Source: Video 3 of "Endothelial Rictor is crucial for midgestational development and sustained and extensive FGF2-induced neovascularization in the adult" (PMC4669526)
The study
The authors delete Rictor, an essential component of the mTORC2 kinase complex, in mouse endothelium and test what this does in the embryo, in the adult skin vasculature and in cultured endothelial cells, including responses to the growth factor FGF2.

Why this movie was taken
It records the capillary bed of the striated skin muscle (panniculus carnosus) in living mice through a dorsal skinfold chamber, 7 days after a wound on the back of the chamber was sealed with matrigel containing FGF2 (1.5 µg/ml) and heparin. Intravital fluorescence microscopy, 20× magnification, greyscale; bright signal is injected FITC-labelled 70 kDa dextran, which marks perfused vessels. Mice are controls (corn oil) or tamoxifen-induced endothelial Rictor knockouts. Probably control comes first and knockout second, as stated for Video 1 of the series; this order is not stated for this movie. Scale bar 50 µm. Frame interval not given.

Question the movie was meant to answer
After 7 days of FGF2, what do the skin-muscle vessels look like (diameter, shape, arrangement) in control and in endothelial Rictor knockout mice, and do they differ?

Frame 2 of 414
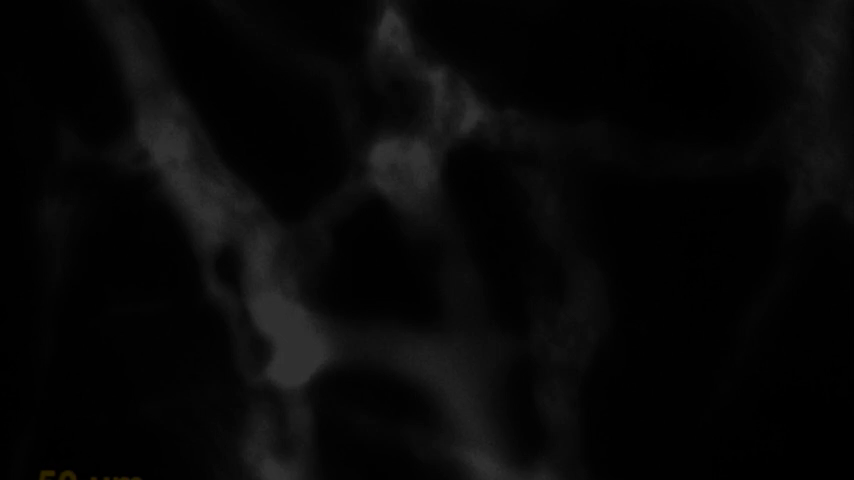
The capillary bed of the thin skin muscle has been remodelled during a week of wound healing under FGF2-loaded matrigel. In resting striated muscle, capillaries are narrow, fairly uniform tubes running largely parallel to the fibres, with short cross-links, and red cells pass through nearly in single file. Here the perfused vessels instead form an irregular mesh: a broad trunk meets a branch point and thinner segments join neighbouring vessels at varied angles. The 70 kDa dextran travels in plasma and mostly stays inside vessels, so it outlines open lumens but not the endothelial cells themselves, nor any unperfused sprouts.

FGF2, presented with heparin, activates endothelial FGF receptors, which in other work drive proliferation, migration and survival through ERK and PI3K–Akt. Rictor-containing mTORC2 phosphorylates Akt at Ser473 and influences the actin cytoskeleton; the experiment asks whether this remodelling needs it. How much of the mesh is due to FGF2 and how much to wounding and the gel cannot be read from this field, because vehicle-treated beds in the same series are also looped and irregular after a week.

This is probably a control mouse, though the frame does not say. Beside the trunk, a slim channel separates and rejoins around small unlabelled gaps, which could reflect vessel splitting by tissue pillars, or simply a looping sprout or overlapping vessels. The overall dimness is probably a video fade-in, so it says nothing about perfusion.

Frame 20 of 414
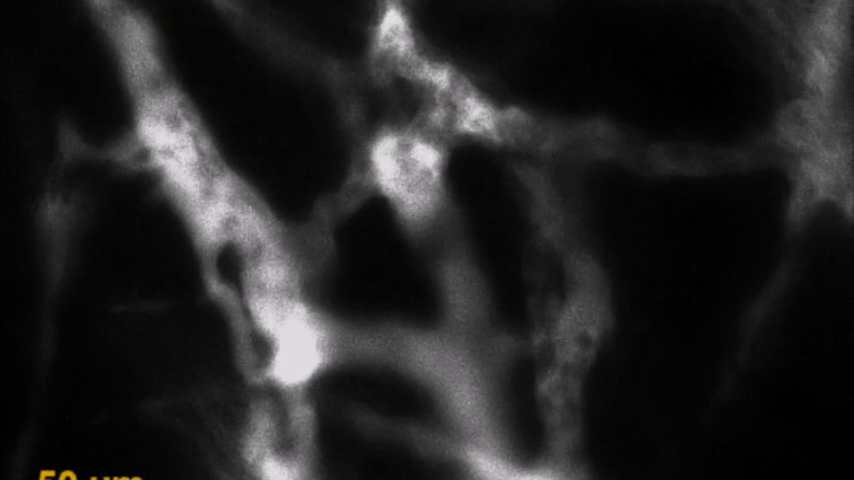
Blood is streaming down the broad trunk toward the branch point. Dark mottles in the trunk keep a recognisable pattern from frame to frame while shifting steadily that way, and the vessel outlines hold still. Red cells exclude dextran, so the mottles are probably passing red cells, singly or in clusters, in labelled plasma. The trunk is wide enough to carry several abreast, unlike a typical muscle capillary. The side of the mesh drains differently: slower cell shadows travel along the thin bridge from the trunk to the rounded segment beside it, so the trunk is giving blood away to its neighbours here and not collecting it.

At the branch point, the very bright pocket lengthens and shortens repeatedly, its upper edge shifting within the trunk. This probably marks a changing boundary between cell-poor plasma and the red-cell-rich stream, as unequal branches can divide cells and plasma unevenly.

The small gaps beside the trunk persist, so they are tissue rather than passing cells, though pillar and loop remain indistinguishable. The overall brightening is the video fade-in, not dextran arriving.

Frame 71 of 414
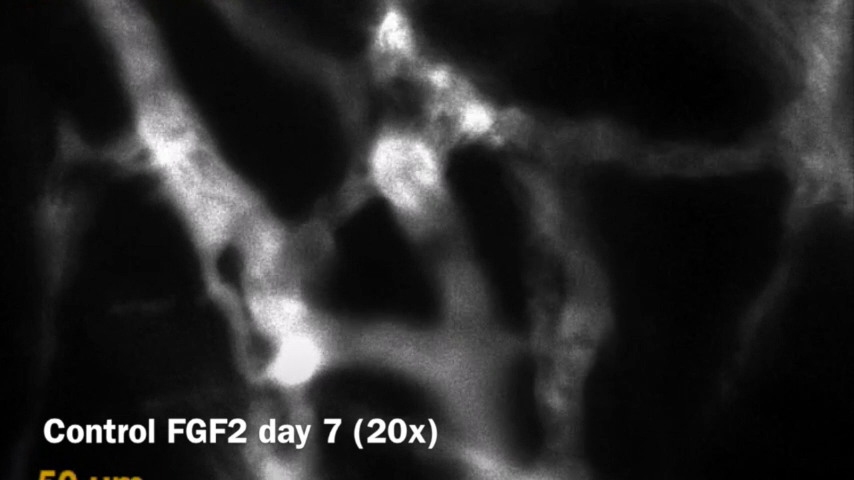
These are the control vessels, as the on-screen label now confirms, so this wide, irregular mesh is one field of endothelium that still has Rictor after a week of wounding, matrigel and FGF2. It cannot all be credited to FGF2, because vehicle-treated beds in the same series are irregular too. Blood keeps running down the trunk and outward along the thin bridge to the rounded segment, while every outline and connection stays put. Perfusion is therefore ongoing, and the clip is probably too short to show remodelling, which takes hours to days.

The slim channel beside the trunk is a working bypass: near the middle of this interval a dark shadow, probably a red cell, enters its upper end and travels toward the branch point, several times more slowly than the cells in the trunk. A narrower side path with less driving pressure across it would behave like this.

At the branch point, the brightest core stays put while the plasma region above it changes shape, with no lasting trend. A segment turning along the viewing axis would stack more labelled plasma in depth, or cell-poor plasma may collect there.

The smooth cross-branch beyond the branch point is not stagnant. Faint shadows cross it about two and a half times as fast as those in the trunk, so fast flow, with defocus, probably blurs the cells.

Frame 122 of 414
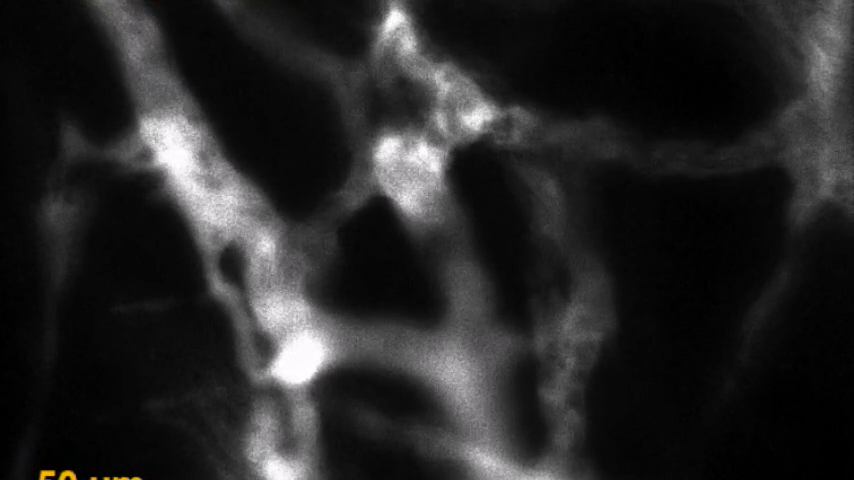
The control network keeps its shape while blood runs through it in steady directions. Cells move down the trunk and out along the bridge, and the mottled vessel on the other side of the mesh carries cells away from the upper junction; no branch opens, closes or lastingly changes calibre. Another dark shadow, probably a red cell, passes through the slim bypass from its upper opening to the branch point. The tissue between vessels also stays dark, so these vessels show no obvious build-up of leaked 70 kDa dextran here, although slow leakage could be missed in a short clip.

With the caption gone, two narrow, dextran-filled channels can be seen below the branch point, running side by side around an elongated gap and meeting again lower down. They did not form during this interval. Together with the gaps beside the trunk, they show repeated local division and rejoining of the blood path. That pattern makes intussusceptive splitting, in which tissue pillars partition a lumen, somewhat more plausible, but fused sprouts or overlapping vessels would look similar; proof would need the pillars resolved in depth or followed over days. Similar gaps also occur in vehicle-treated control beds of the same series, so they need not be an FGF2 effect.

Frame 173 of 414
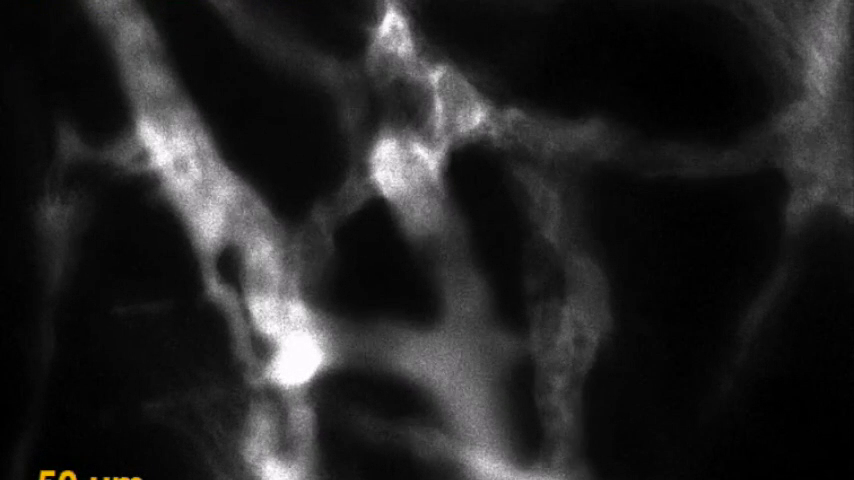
The slim bypass beside the trunk now carries several blood cells in turn, which shows that it is an open path from trunk to branch point and not a blind sprout. One dark body, most likely a red cell, enters at the upper opening, lingers for several frames beside the upper tissue gap where it interrupts the dextran across the whole lumen, then squeezes past and travels to the branch point. At least two more shadows follow it along the same route. The lumen there is therefore of capillary size, and its entrance is probably the tightest point, although how the channel formed remains unresolved.

The trunk's cells keep streaming past at roughly three times the speed of those in the bypass. At the branch point the plasma pocket above the bright core repeatedly merges with it and separates again, as the mixture of plasma and cells arriving from the trunk changes. The core itself is too bright on the display to show whether its own content varies.

Near the rounded segment, the upper junction shows a dimmer centre edged by brighter plasma, consistent with a passing cell cluster. No vessel splits or lastingly changes calibre.

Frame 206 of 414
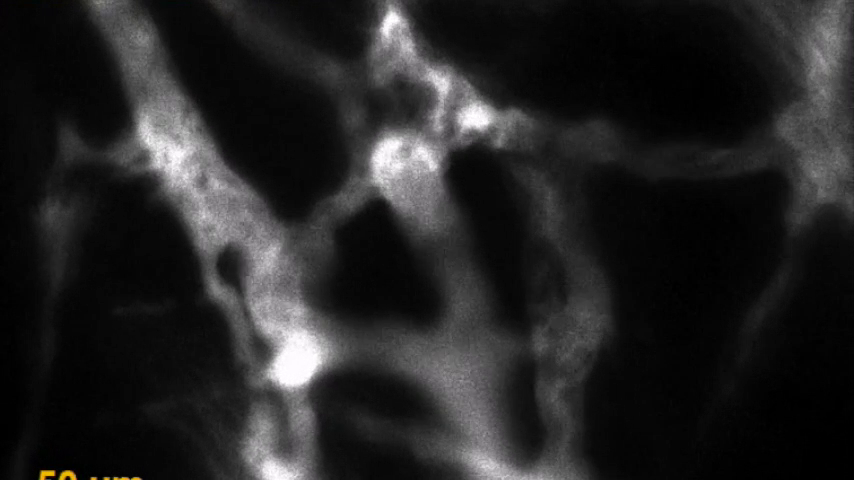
The control network carries a constantly changing mixture of plasma and red cells through vessels whose walls and connections stay put. In the rounded segment, a dim centre rimmed by brighter dextran appears, breaks up and returns, and by now the plasma has gathered as a bright cap over a dimmer lower part. Red cells probably pass in clusters through the middle of this wide lumen, leaving cell-poor plasma near the wall. In other microvessels, flow likewise drives red cells away from the wall and leaves a cell-depleted layer there (PMC5864934). A vessel bending in depth could exaggerate the rim.

At the upper junction, which receives blood from the long cross-branch, the dim centre has given way to mottling and a bright plasma pocket at that branch's mouth. This supports a passing cell cluster over a tissue pillar there; the fully dark gap next to it stays and is tissue.

The gaps beside the trunk persist too. The slim bypass is crossed once more, by a dark cell-sized shadow that enters from the trunk and has almost reached the branch point by now.

No vessel splits or lastingly changes calibre, and dextran does not visibly accumulate outside.

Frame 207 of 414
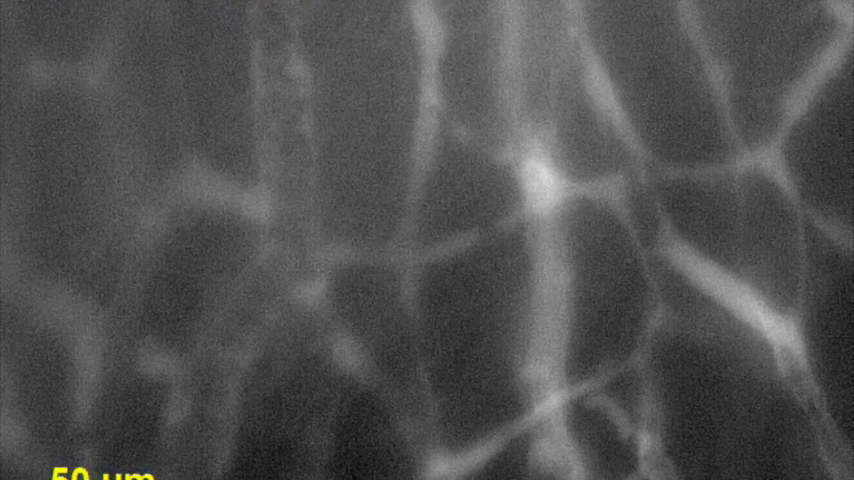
The movie has cut to a different capillary bed, probably that of an endothelial Rictor knockout, though no label confirms this yet. After the same week of FGF2, its capillaries are mostly slender, fairly even tubes; several run roughly parallel, presumably along the fibres, and thin oblique links join them into meshes. The bed is therefore not simply resting muscle, whose capillaries in the baseline recordings of this series are longer and less cross-linked. Not every vessel is slender: faint paired lines border a dim lumen about as wide as the control trunk, if the similar scale captions mean equal magnification, and the bright straight vessel is intermediate. The finer branches are roughly half to two thirds as wide as most of the control's branches.

If this is the knockout, endothelium lacking mTORC2 may receive FGF2 but fail to enlarge its capillaries, perhaps through weaker Akt Ser473 phosphorylation or altered actin control. Regional variation or uneven FGF2 exposure could also contribute. A small mesh beside the oblique branch shows that small loops occur here as well.

The tissue between vessels is greyer than in the control, but defocus or display scaling could cause that, so it does not establish dextran leakage. One frame cannot show flow.

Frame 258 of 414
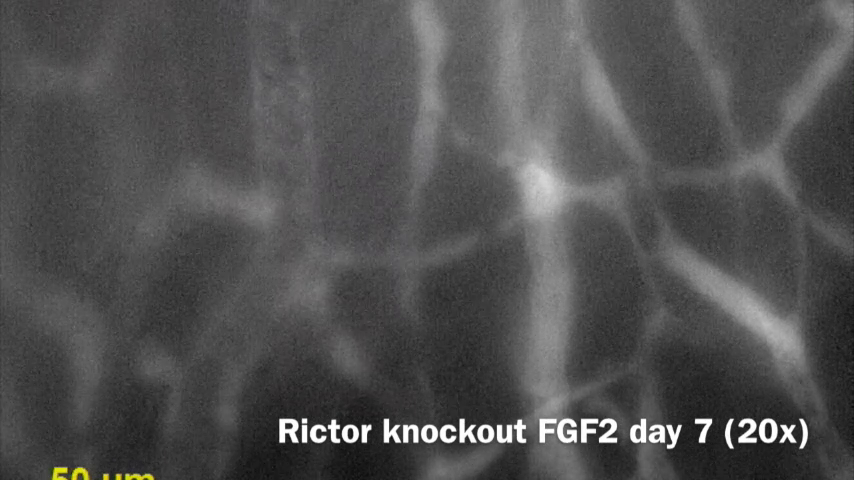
The caption confirms that this is the Rictor knockout bed, and it is a working circulation. In the wide dim vessel, red-cell shadows move steadily along between two stable edges toward its junction and continue into the broad limb beyond. In the bright straight vessel, shadows run away from the bright node about twice as fast, and past the end of the brightest oblique segment they leave it at a similar pace. No vessel opens, closes or widens here. The finer capillaries' narrow calibre is therefore unlikely to reflect a general failure of perfusion.

A reading consistent with this is that endothelial mTORC2 is needed for FGF2 to enlarge capillaries, although Akt and actin are not visible, one field cannot exclude regional variation, and the wide vessel, about as broad as the control trunk, shows that large lumens also exist in this bed. Whether that one is an arteriole, a venule or an enlarged capillary is not clear.

The junction below the wide vessel brightens and dims repeatedly, consistent with a changing mix of cells and plasma. The bright node stays fixed, perhaps where a vessel turns in depth. Tissue haze shows no progressive rise that would suggest leakage.

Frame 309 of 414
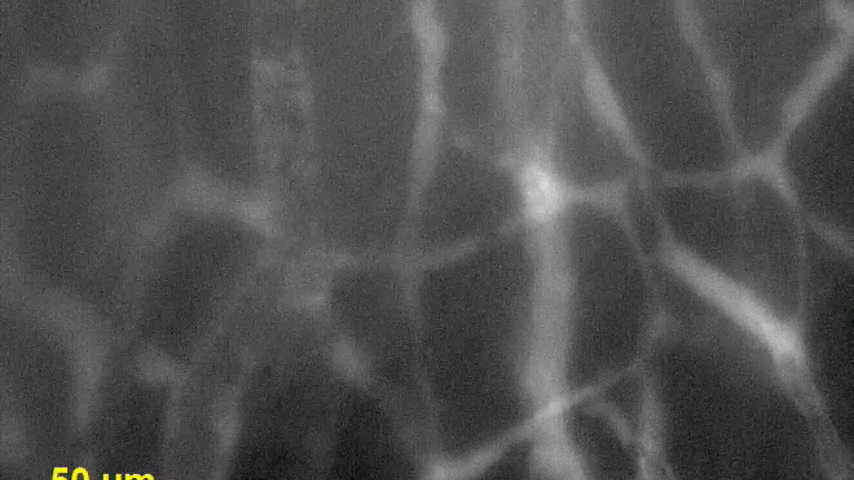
The knockout bed keeps its architecture while cells and plasma flow through it at steady speeds. In the wide dim vessel, cell shadows continue toward the junction and on into the limb beyond; in the bright straight vessel they run away from the node about twice as fast. The short link just above the oblique branch briefly loses dextran contrast a few times, each for only a few frames, and the matching shadow appears a moment later in the capillary beyond it. That order in space and time fits red cells or short cell trains passing through, and a change of focus would not produce it.

The thin capillary below the faint cross-link stays as it was: it is faint partway along, probably where it dips out of focus or carries little plasma, and clearer on either side. No new connection forms.

With the caption gone, the oblique branch is seen crossing the bright straight vessel, brightest where their signals add, which suggests overlap in depth as much as a junction. Beside it, a short curved twig encloses a small mesh, so small loops are not special to the control. The firmer contrast is how slender most capillaries are. Vessels that persist but stay narrow fit an effect of Rictor loss on FGF2-driven enlargement more than on capillary maintenance.

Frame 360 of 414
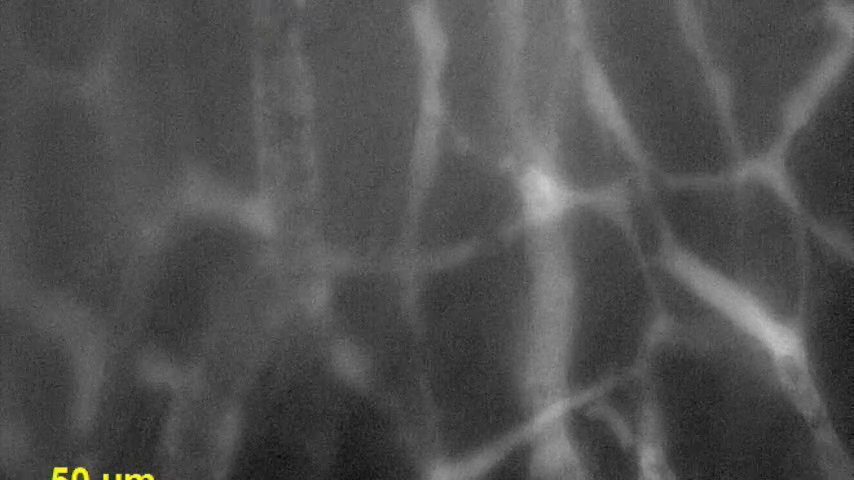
The knockout bed keeps exchanging cells and plasma through vessels that hold their calibre. The thin capillary curving down from beside the bright node carries faint dextran throughout; small flickers come and go without a lasting break or filling. Below its junction, the short link above the oblique branch again dims for moments at a time, and each shadow then travels on down the next capillary. Red cells are therefore probably reaching even these narrow paths, in bursts separated by plasma.

In the wide dim vessel, coarse mottles have given way to a dim, speckled core between brighter edges, consistent with red cells travelling centrally and plasma at the wall, as in the control's rounded segment. Dark mottles also stream away from the brightest oblique segment, so they lie downstream of it, and that smooth segment feeds a vessel carrying cells.

Rictor-deficient endothelium thus sustains perfusion down to very fine links. The main visible difference from control remains the narrower capillaries, with no visible remodelling or progressive leakage.

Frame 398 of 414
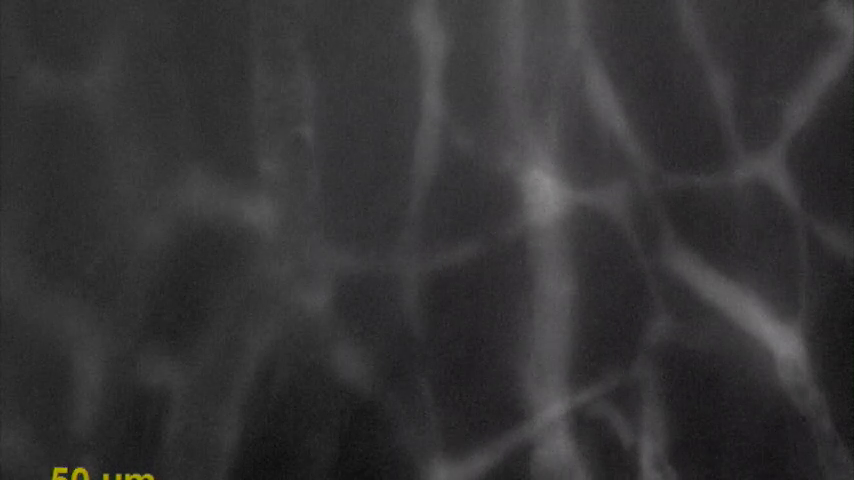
The knockout bed continues to perfuse through this interval without visible remodelling. In the wide dim vessel, red-cell shadows switch between fine speckle, coarse clumps and distinct dark mottles while its edges stay put, and they keep moving toward the junction at an unchanged pace.

The short, narrow link just above the oblique branch loses dextran contrast, regains a continuous column, then weakens again. The shadows show up shortly afterwards in the capillary beyond, so this probably reflects intermittent passage of red cells through a lumen with room for little plasma around them; a focus shift would not travel along the vessel. The final overall dimming is a video fade-out, since the scale caption dims too; it is not loss of flow or dextran.

Seven days after FGF2, Rictor-deficient endothelium here supports mostly slender capillaries joined by thin links, whereas the control field has wider, more uneven branches. This fits a need for mTORC2 in FGF2-driven enlargement, but one field per genotype cannot establish it, and vehicle-treated beds in the same series show that wounding and the gel alone also make irregular meshes.

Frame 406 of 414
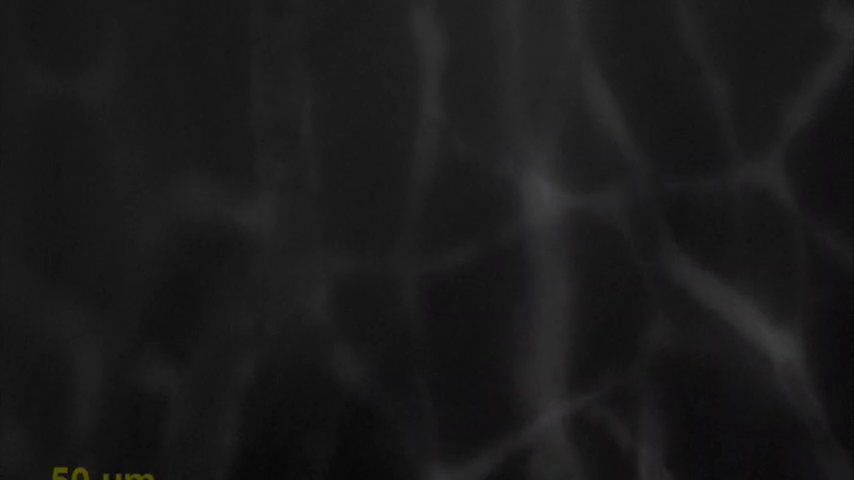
The knockout bed shows no new biological change as the clip ends. Its vessels keep their positions, calibres and connections while everything dims together, scale caption included, so this is the video fade-out continuing and not dextran washing out or flow stopping. In the wide dim vessel the mottling still moves along the lumen toward the junction as the fade deepens, consistent with red cells passing to the end. The narrow link above the oblique branch can still be followed faintly, brightening and then weakening as before.

One caution about my closing comparison: "slender" describes the knockout's capillaries, not every vessel, because this bed also contains that wide vessel, as broad as the control trunk. The trunk gave blood off along its measured branches, so it behaves like a feeding vessel rather than a collecting venule, while the class of the knockout's wide vessel is unknown. Part of any calibre difference could therefore come from comparing different vessel classes. The orderliness of the two fields is not a safer contrast, as their main vessels are aligned to a similar degree. The best-supported difference is that the knockout's finer branches are narrower; diameters measured in matched vessels across several mice would test it.

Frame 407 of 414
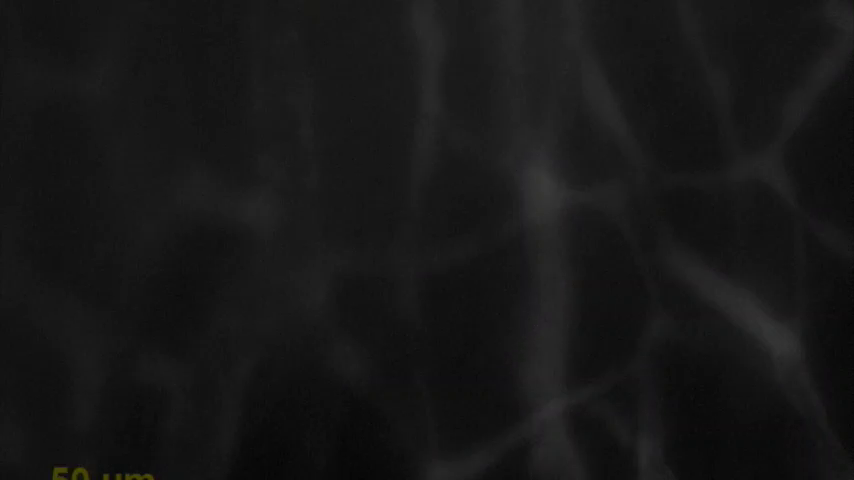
The knockout bed shows no structural change over this single frame step. Its capillaries, cross-links and wide dim vessel stay in place as the fade-out deepens, so the lower signal says nothing about flow or dextran clearance.

The narrow link above the oblique branch can be followed as a faint, nearly continuous dextran column from its upper junction down to the oblique branch, where it was weaker a frame earlier. Plasma may have refilled it as a red cell moved on, in keeping with its earlier brief, intermittent losses. However, other fine capillaries nearby also look slightly crisper, so a small focus or compression change is at least as likely, and one frame cannot separate these. Either way, the link was already there, and its reappearance is not vessel growth. The genotype comparison is unchanged.

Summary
FGF2 stimulates endothelial growth and migration, and mTORC2, which needs Rictor, can relay growth-factor signals to Akt and the actin cytoskeleton. The movie shows perfused lumens after seven days of FGF2, not the remodelling itself or any signalling.

In the control (frames 2–206, labelled by frame 71), wide vessels and thin branches form an irregular mesh. Red-cell shadows stream down the trunk toward its branch point and leave it along a thin bridge, a slim bypass and a faster cross-branch, so the trunk feeds its neighbours. Single dark cells cross the bypass repeatedly (entering near frames 50, 88, 124, 140, 150 and 189), about three times more slowly than the trunk's cells.

At frame 207 the movie cuts to a second bed, labelled Rictor knockout by frame 258. Its capillaries are mostly slender with thin oblique links, alongside one wide, dim vessel. Cells run steadily along that vessel and about twice as fast along the bright straight one. A short link dims briefly and repeatedly, and each shadow reappears about three frames later in the next capillary (frames 270–390), so fine paths carry cells too.

Neither bed visibly sprouts, splits, lastingly changes calibre or progressively leaks. Dimming at both ends is video fading. Without a frame interval, real times and flow speeds are unknown, and speeds are compared only within each bed.

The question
The movie answers partly. Control vessels after FGF2 look wide, uneven in calibre and irregularly connected, with small gaps and parallel channels (frames 2–206). Knockout capillaries look narrower and more even (frames 207–398); most fine branches are roughly half to two thirds as wide as the control's branches, if both captions mean equal magnification. The authors' description of this recording reports significantly smaller diameters in the knockout at day 7, which agrees.

Calibre of the branches is the best-supported contrast, but it does not hold for every vessel: the knockout's widest vessel is as broad as the control trunk. Arrangement is less secure here, since vessels in these two fields are aligned to a similar degree, although the wider-field recordings of the series show more parallel vessels in the knockout. Vehicle-treated day-7 beds of both genotypes are also looped and irregular, so wounding and the gel explain part of the mesh. One field per genotype and no baseline of the same vessels mean this movie cannot establish that FGF2-driven enlargement needs Rictor.

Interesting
1. Control vessels divide and rejoin around small persistent gaps beside and below the trunk (frames 2–206). This could be intussusceptive splitting by tissue pillars, or sprout loops or overlap. I am confident of the gaps and that one such channel carries cells, but not of the mechanism; similar gaps occur in vehicle-treated control tissue, so FGF2 may not be required. Depth-resolved imaging of labelled endothelium over several days, in both genotypes, would test it.

2. In the control, a red cell lingers at the bypass entrance before passing (frames 124–135), while cell-poor plasma pockets shift at the branch point. Side channels may receive few cells and much plasma, which could alter wall shear and decide whether they persist. I am confident of the slow single-cell traffic; the consequence is a guess. Labelled red cells and fast line scans would measure cell content and speed.

3. A short knockout link loses and regains dextran repeatedly, just before the same shadows cross the next capillary (frames 270–390). Red cells probably pass in bursts through a narrow lumen, possibly limiting local oxygen supply. My confidence that these are moving cells is fairly high; that Rictor matters is unknown. Labelled red cells, and calibre-matched control capillaries, would show whether this depends on Rictor.

